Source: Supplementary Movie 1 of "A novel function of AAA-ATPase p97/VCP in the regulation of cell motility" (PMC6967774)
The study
The authors lower p97/VCP, a multifunctional ATPase linked to protein degradation, with siRNA in cultured human osteosarcoma cells (U-2 OS), and examine the actin cytoskeleton and cell migration.

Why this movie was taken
It is the live-imaging comparison of actin in cells with and without p97/VCP knockdown, made alongside scratch-wound migration assays. Two panels side by side: left, siLuc (control siRNA against luciferase); right, siVCP (siRNA against p97/VCP). No drug is mentioned for this movie. The greyscale signal is fluorescent actin, probably actin-GFP, which the paper names for another live experiment but not explicitly for this one. Each panel has its own printed clock, apparently h:min:s, running from 00:00:00 to 00:31:32 (left) and 00:31:29 (right), so about 31.5 min in all; with about 65 distinct frames, this is roughly 30 s per frame. Scale bars are 10 µm, according to the matching figure.

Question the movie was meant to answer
How do actin structures behave over time in control and p97/VCP-knockdown cells, and do the two differ?

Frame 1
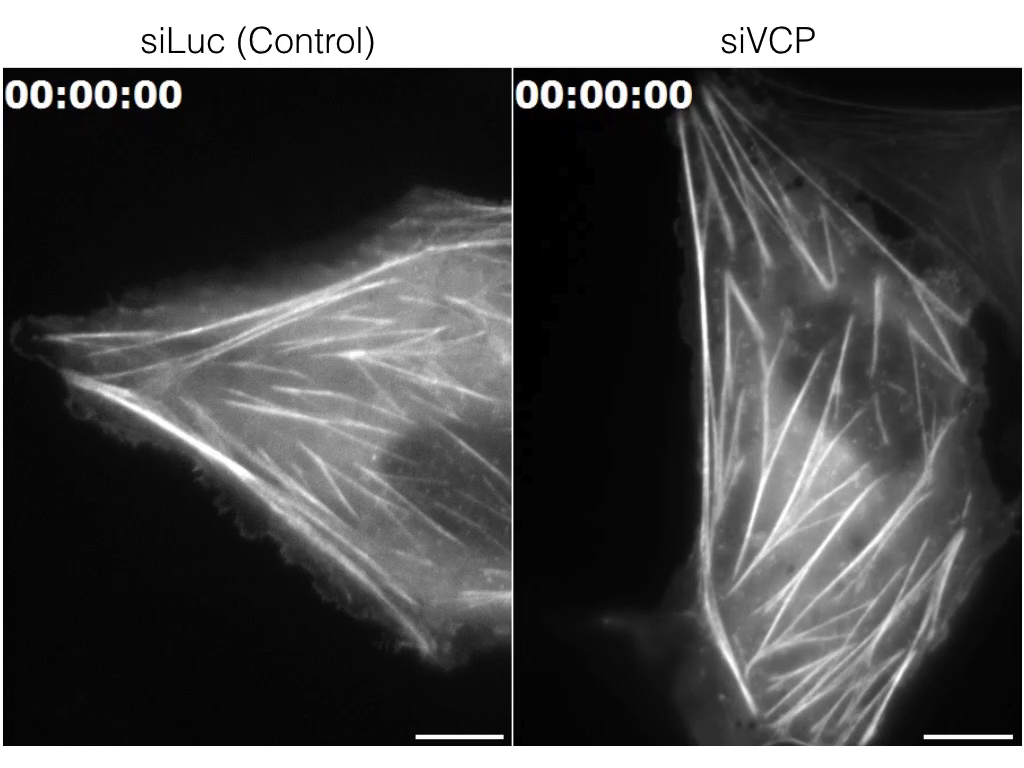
Both U-2 OS cells are spread and braced by stress fibres, bundles of actin filaments that, as known from other work, are crosslinked by α-actinin, tensed by myosin II and anchored at focal adhesions. A migrating cell must keep rebuilding this system: branched actin pushes the edge outward, while bundles contract, then disassemble or slide as adhesions turn over. p97/VCP extracts ubiquitylated proteins, often for the proteasome, so losing it could plausibly stabilise regulators of actin or adhesion; the movie asks whether bundle turnover changes.

In the control, thick peripheral bundles run along both flanks and converge on a tapered tip, with shorter fibres between them. Thin, ragged membrane fringes extend beyond the flank bundles, suggesting small protrusions or ruffles outside the contractile frame. Diffuse actin, probably monomers plus fine unresolved filaments, fills the cytoplasm and thins over what is probably the nucleus.

The knockdown cell is also polarised in tension: one long bundle braces its smooth free edge, and many straight, sharply defined fibres cross the body, crowding at one end, where several seem to end at the margin, probably at adhesions. These fibres look more prominent, but one cell per condition, with differing shape and expression, cannot establish a knockdown effect, and a single frame says nothing about turnover.

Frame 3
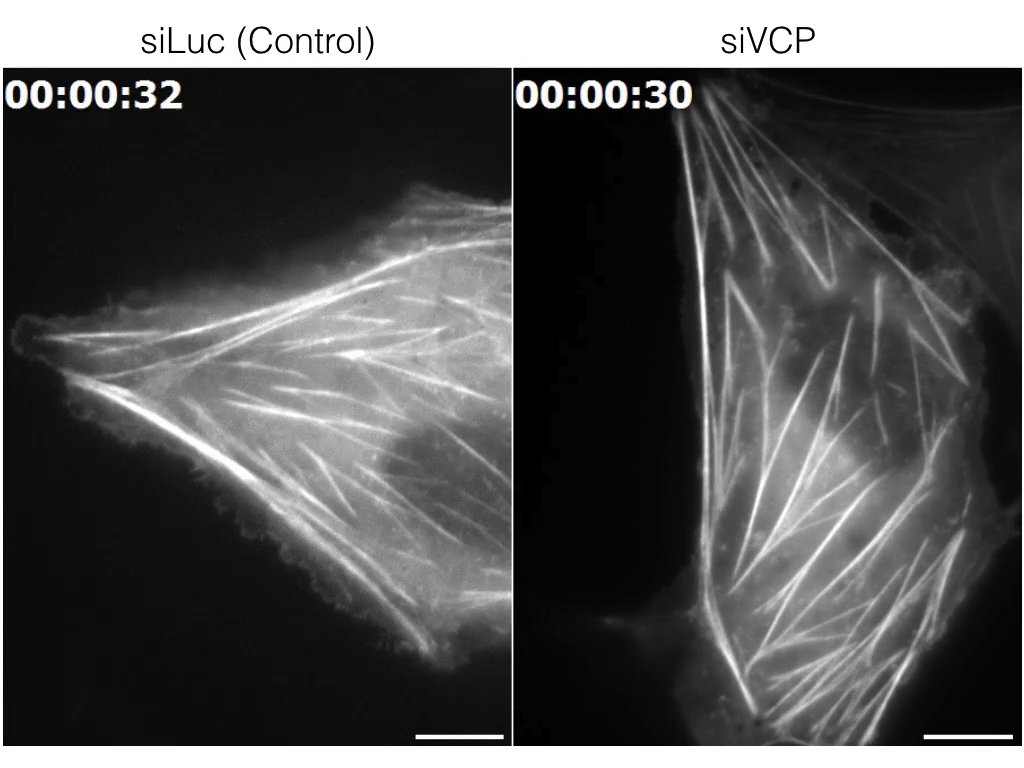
Over half a minute both cells hold their stress-fibre networks essentially fixed, while the thin actin at their margins remodels. In the control, the flank bundles, the shorter internal fibres and the bright node where several of them meet keep their positions and lengths. The membrane fringe outside the lower flank bundle changes its outline, with spiky projections giving way in places to rounder lobes. This fits rapid turnover of branched actin at a ruffling edge, outside bundles that crosslinking and adhesion hold in place.

The knockdown cell's fibres are equally stable, and its margin changes too: the ruffle and the clear gaps beside the diagonal bundle facing the neighbouring cell have altered shape. Protrusive activity therefore persists with p97/VCP lowered, and fibre stability does not yet separate the conditions, since 30 s is short for bundle turnover.

The control's fibres and diffuse actin brighten together, so this is probably illumination or display rather than new polymerisation.

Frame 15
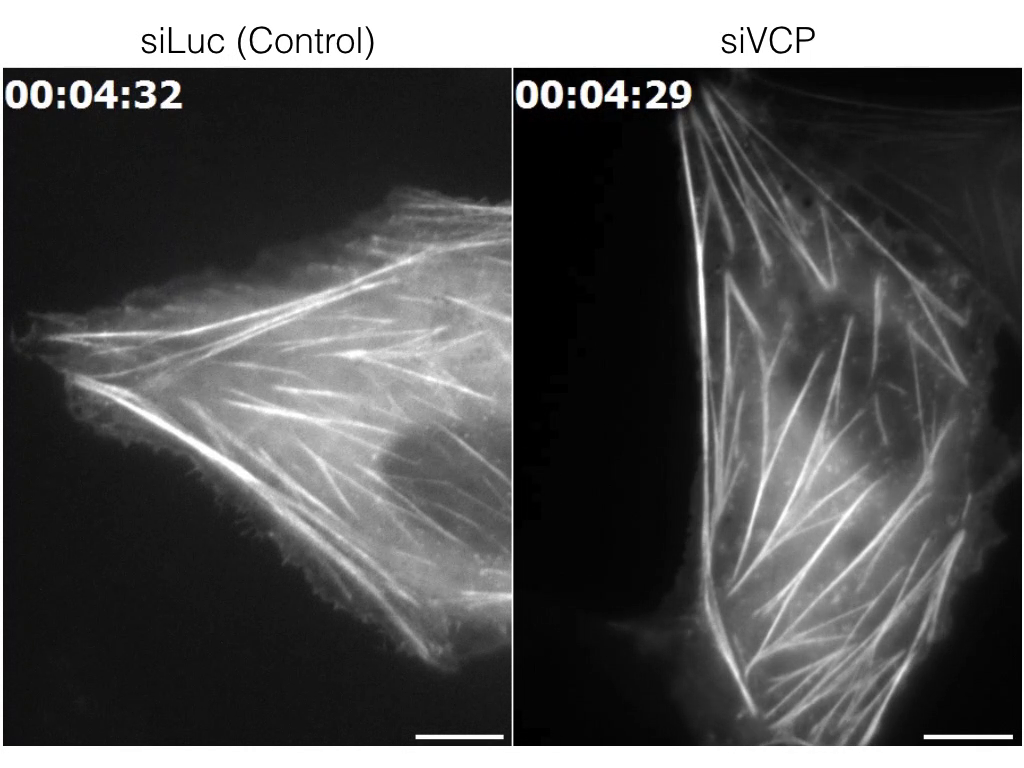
Four minutes on, actin turnover is still concentrated at the margins of both cells, while their contractile bundles stay in register. In the control, the membrane outside the upper flank bundle has spread outward into a broader, scalloped fringe, with short ridges near its wide end. This is probably branched-actin protrusion with some new bundling, although sharper focus may exaggerate it. Along the lower flank, rounded lobes have given way to a narrower fringe bearing fine spikes. These could be filopodia or retraction fibres left as lobes withdrew. The tip's rounded outline has also become ragged.

In the knockdown cell, the clear gaps along the diagonal bundle have filled in and the adjacent ruffle has flattened, so thin lamella from this cell or its neighbour has probably spread there.

Major fibres in both cells keep their ends and branch points, which fits stable anchorage with balanced tension. Molecules may still exchange within unmoving bundles, so this does not measure turnover, and lowered p97/VCP still produces no clear difference in fibre persistence.

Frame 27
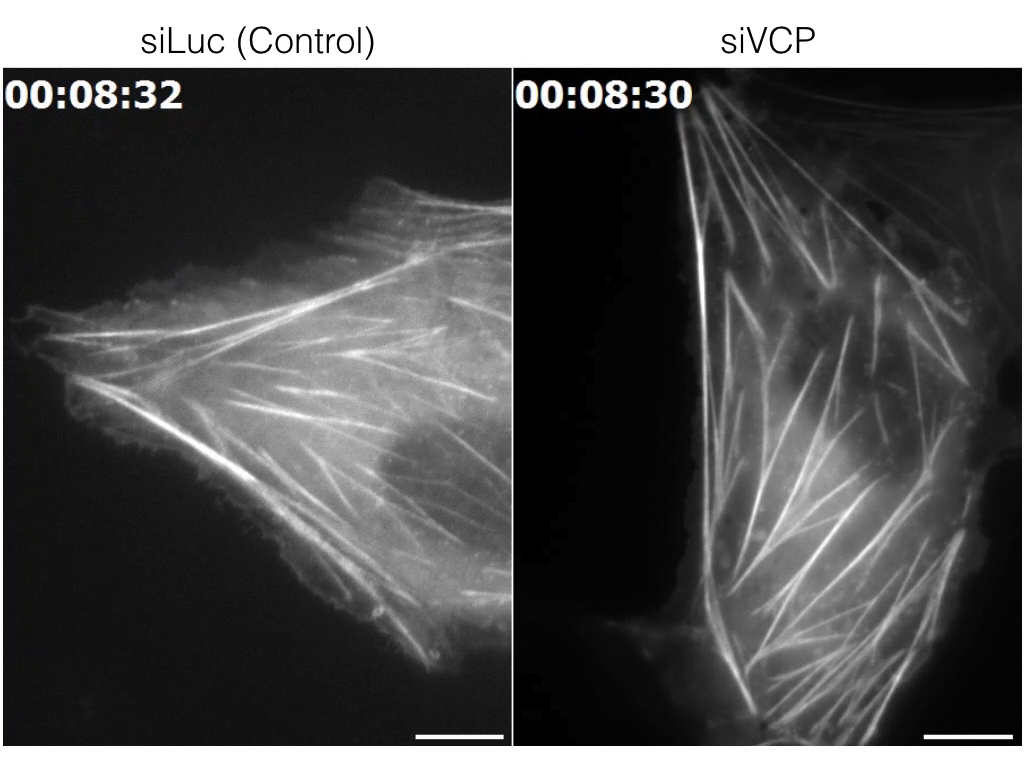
The control cell is cycling actin at its margin and has begun to loosen one end of its contractile frame. Along the lower flank, the narrow spiky fringe has filled back out into broad, rounded lobes, probably through fresh branched-actin assembly. The far end of the lower flank bundle now looks frayed, with fine strands curving away from it, and a compact actin ring has appeared beside it since about 00:07:00. At the wide end of the upper flank, a thin lobe has advanced about 1 µm, and the ridges behind it have lengthened into a fan that meets the upper cable at its junction. There the cable, continuous with the wide-end fibres four minutes ago, has splayed and lost roughly a third of its contrast, while its middle stays bright. Probably filaments are parting or exchanging partners at that junction. Other inner fibres keep their positions; their slight, general dimming may be bleaching or focus.

The knockdown cell's fibres still hold their ends and lengths. Its thin lamella remains active: a clear gap beside the diagonal bundle reopened to about 4 µm² by 00:06:30 and is already closing again, and the fringe on the neighbour-facing side has changed outline. Lowered p97/VCP thus hasn't stopped edge remodelling, though the control's lobes are more conspicuous in this one pair of cells.

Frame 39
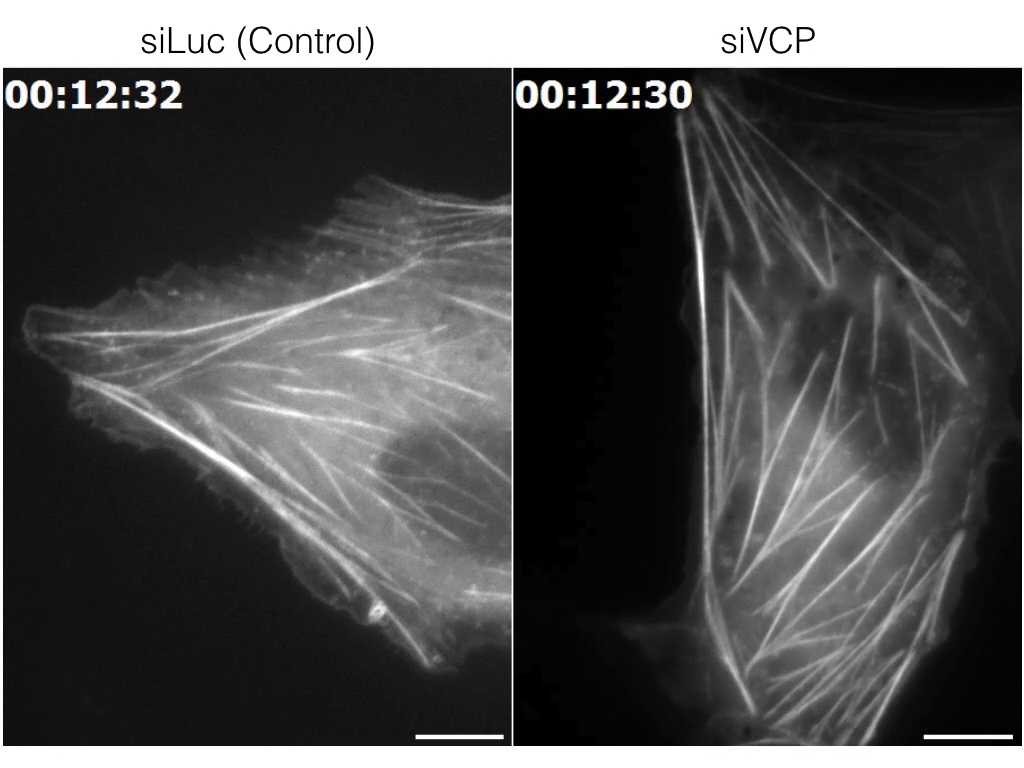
The control cell is remodelling part of its contractile frame further, as well as its fringe. The upper flank bundle, which continued into the fibres at the cell's wide end, has kept thinning there, leaving a weak, splayed junction. Over the same minutes, short ridges and bright puncta have sharpened in the broadening lamella just outside it. Probably actin links are loosening there while new bundles form at young adhesions, though a focus change could contribute. Most inner fibres remain in place.

The control's ragged tip has rounded into a thin, bright-rimmed lobe, consistent with renewed branched-actin assembly. The compact actin ring beside the far end of the lower bundle has brightened and has now held its place for about five minutes; it could be a folded ruffle, a podosome-like structure or a macropinocytic cup, but actin alone cannot say.

The knockdown cell's fibres keep their ends and branch points. Ruffling has refilled the gap beside its diagonal bundle, and a faint lamella outside the lower free edge has spread. The control's local bundle change is a first hint of a difference, but it is one site in one cell.

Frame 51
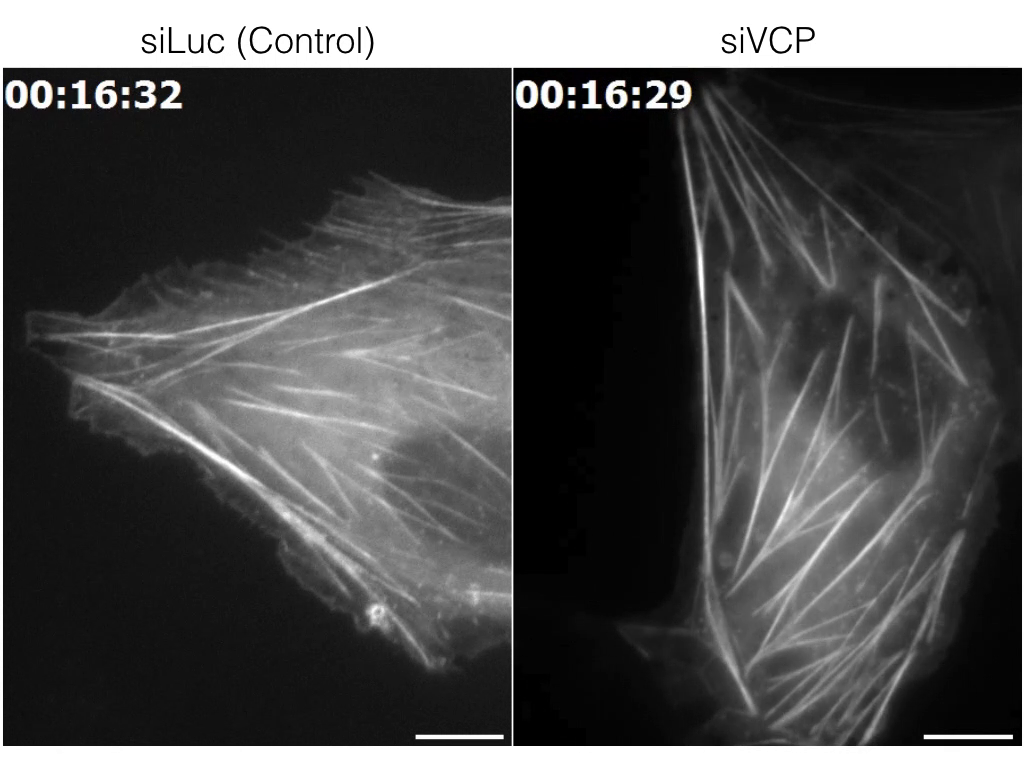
The control cell is gathering the middle of its upper cable while the cable's link to the wide end goes on failing. The two strands that ran side by side there have drawn together into one straighter, slightly brighter cable, much as arcs are known to fuse laterally into thicker contractile bundles in U-2 OS cells (PMC4714978); myosin-driven zippering is probable but not seen. Beyond it, the junction has faded further, so this is local redistribution rather than a stronger frame. The strand from the tip now kinks where it meets the cable's outer arm, a first sign that the path of tension is changing. In the lamella outside, the ridges have lengthened into a comb of oblique spikes, consistent with parallel bundles forming in branched actin as protrusion slows. The tip lobe's rim has dimmed, and the lower bundle has become patchier near its far end, where the actin ring persists.

The knockdown cell's major fibres keep their layout, but its neighbour-facing lamella has spread outward, and thin fibre segments have appeared in line along that margin, probably the beginnings of a new edge bundle. The faint lamella outside its lower free edge has sharpened. The contrast lies in major bundles, not in edge activity, in one cell each.

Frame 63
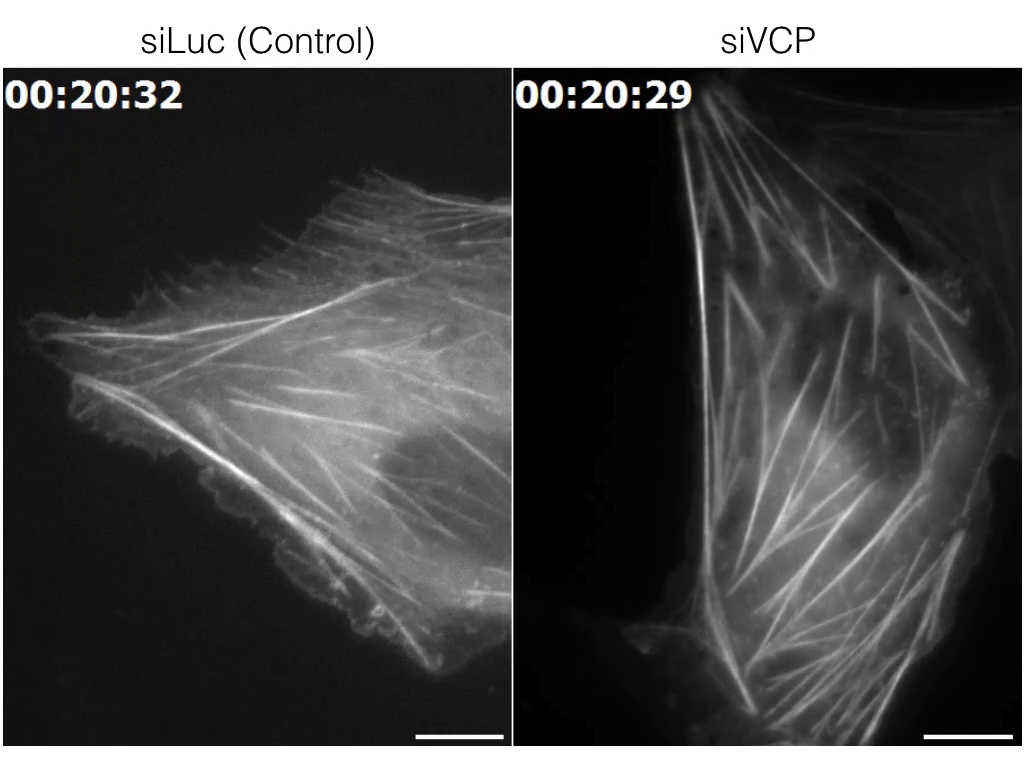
The control cell's upper cable is now failing along its length. Its middle has lost roughly 40% of its contrast in four minutes, more than the general dimming, and its link toward the wide end is down to a bare thread. The strand from the tip is kinked and thin where it meets the cable's outer arm, so the frame no longer carries one straight line of tension there. Lost filaments or weakened anchorage at the wide end would both fit.

Along the lower flank, the actin ring has shed the bright halo around it and dimmed, yet its outline stays in the same place. It has lasted about 13 minutes, which fits a simple macropinocytic cup poorly and a persistent fold or podosome-like structure better. Around it, the lobe has spread outward with a folded, bright rim, and new scallops have appeared farther along the bundle, so protrusion is being renewed there. The tip has reshaped again.

In the knockdown cell, the thin lamella beside the diagonal bundle has withdrawn, opening a clear gap that grew from about 2 to 14 µm² in two minutes. The bundle itself did not move, so its anchorage doesn't depend on that sheet. Along the neighbour-facing margin, the separate thin segments have joined into one slender fibre about 12 µm long: lowered p97/VCP does not prevent this cell from assembling a new bundle. Its major fibres hold.

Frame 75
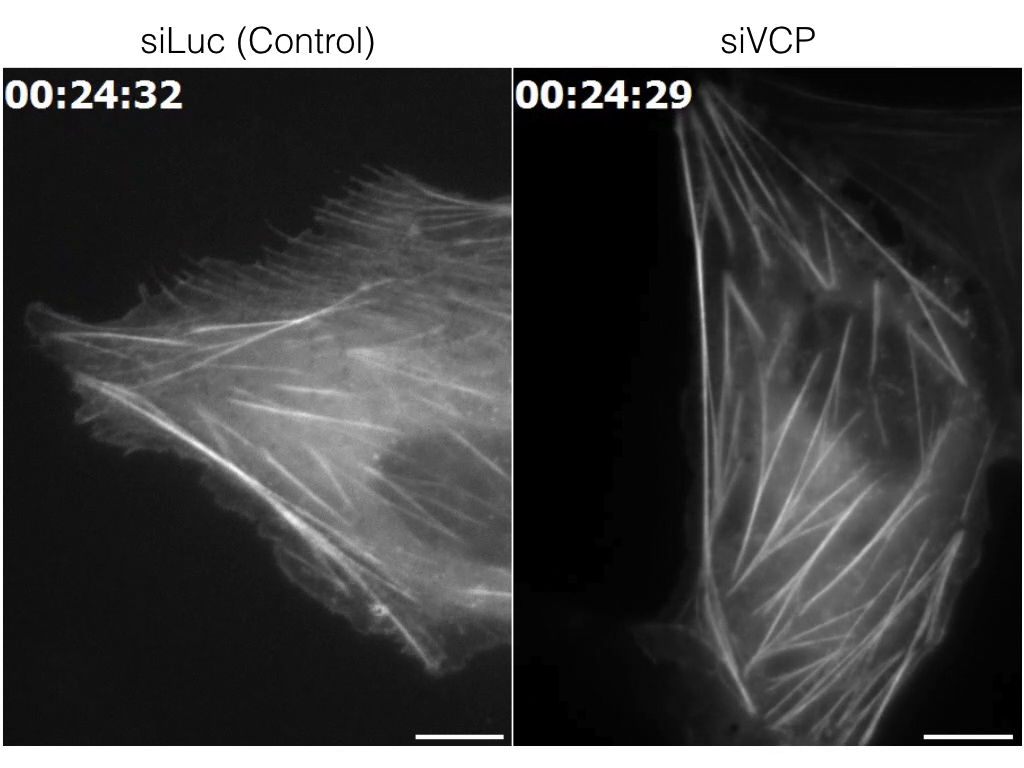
The control cell has rerouted a major tension strand: the flank strand from the tip has come apart from the cable's outer arm. Between about 00:22:00 and 00:23:30 the bridge at the kink faded out, leaving the outer arm as a straight, blunt-ended stump on the cable, while the tip-side piece lines up with a lower branch beside it. In other cells, failed stress-fibre strain sites snap back rapidly (PMC3749209); here the ends shifted by only about 1 µm, so gradual filament loss and relinking to the neighbouring branch is more likely than a sudden rupture. Beyond its fork the cable keeps fading.

Outside it, the oblique spikes have lengthened and multiplied into a nearly parallel comb from the wide end toward the tip, some projecting past the edge like filopodia or retraction fibres. Formins or fascin could be bundling filaments there, but actin alone cannot say. Several short inner fibres beneath the cable have also lost most of their contrast, although deeper focus could contribute. Along the lower flank, the folded lobe has flattened into a smoother sheet, and the ring has brightened again.

In the knockdown cell, the gap beside the diagonal bundle widened until about 00:21:30, then partly refilled. Most fibres keep their layout, but the lower end of one central fibre has begun to thin and bend toward the fibre beside it.

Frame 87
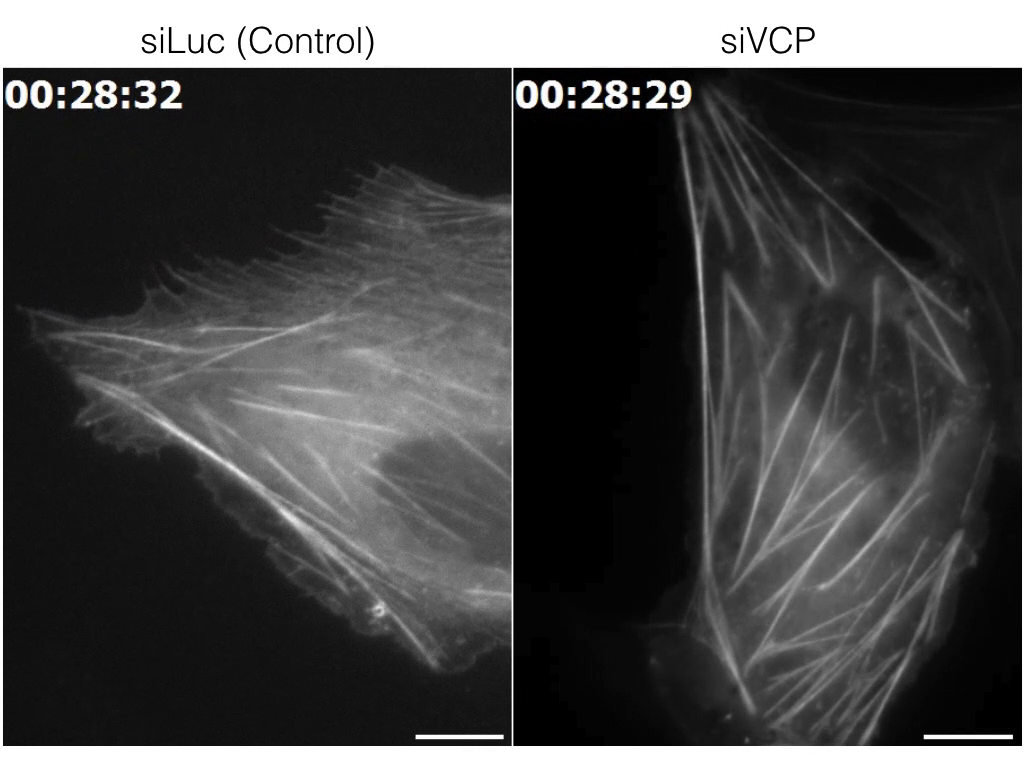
The knockdown cell is now losing part of a major fibre. The lower end of one central fibre has come away: its last few micrometres vanished within about two minutes after 00:24:30, and the remaining end drew back about 2 µm by 00:28:00 to a bright knob, with a faint, curved thread still leading to the fibre beside it. Neighbouring fibres stay sharp, so focus does not explain this. A released anchorage or link, followed by slow contraction, is likely; elastic snapping would be quicker. Bundle detachment therefore still happens with p97/VCP lowered. Lamella has withdrawn again beside the diagonal bundle, widening the gap from about 7 to 19 µm², while a faint rounded sheet with puncta has spread beyond the lower free edge.

The control cell is joining its freed tip strand to the lower branch. The two now form one continuous, sagging bundle, about 2 µm from the stump it left, and the fork beyond has faded. Tension along this new route is probably lower, since the strand bows.

The control's upper edge has drawn back between the actin spikes, leaving several longer and more curved. Those probably include retraction fibres still held by adhesions, although filopodial growth could add to them. The tip has narrowed from a rounded lobe into a point, and the ring beside the far lower bundle remains distinct.

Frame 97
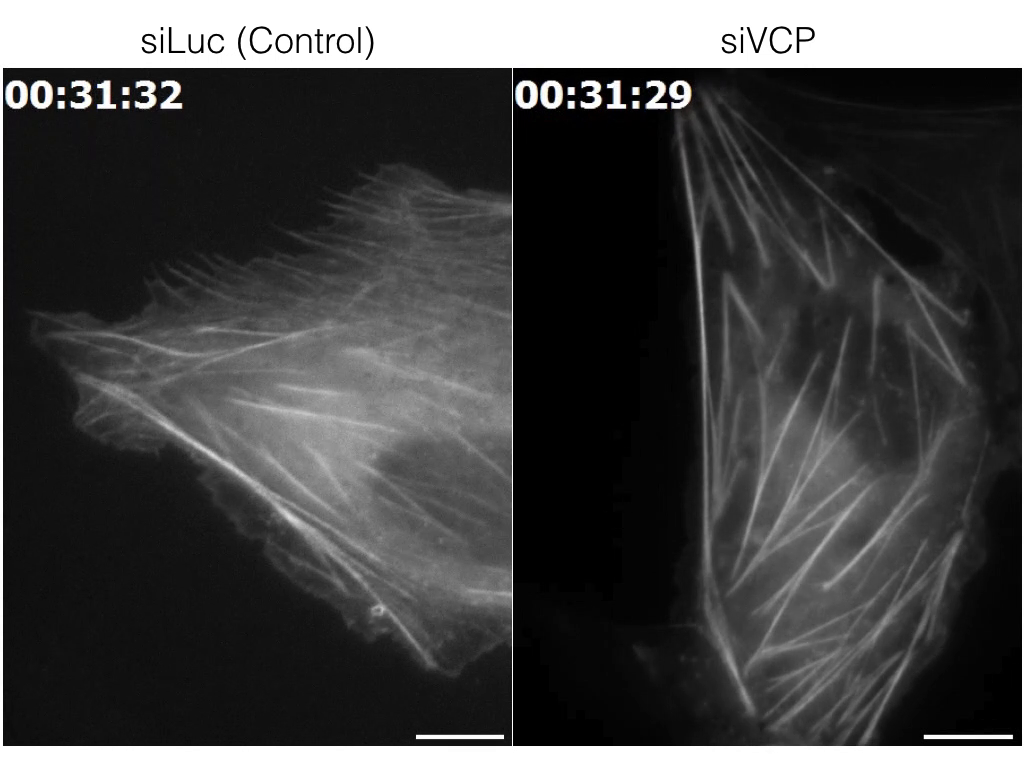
The control cell is relaxing the upper part of its frame further, and its edge keeps remodelling. The tip strand, now part of the lower branch, sags more deeply, and the cable beyond the fork has faded step by step to a thin trace. Fewer linked filaments, or lost anchorage at the wide end, would let the remaining tension bend it. The blunt stump of the old outer arm persists, now tilted. The spike comb remains, and the lobe below the tip has filled out into a rounder sheet, so protrusion continues beside retracting membrane. The lower bundle, the inner fibres near the nucleus and the compact ring stay put.

The knockdown cell's shortened central fibre keeps its new, knobbed end without retracting further, so that end is probably held again, perhaps by a new link. Its other fibres keep their ends and branch points. The gap beside the diagonal bundle stays open, and the faint sheet beyond the lower free edge has lost its rounded outline, probably thinning or withdrawing.

Over 31 minutes, both cells cycled their edges and both altered bundles: the control rerouted and largely lost an upper cable, while the knockdown cell lost one fibre end and built one thin margin fibre. Bundle change is far more extensive in the control. That is compatible with slower bundle remodelling when p97/VCP is lowered, but one cell each, differing in shape and position, cannot establish it or measure molecular turnover.

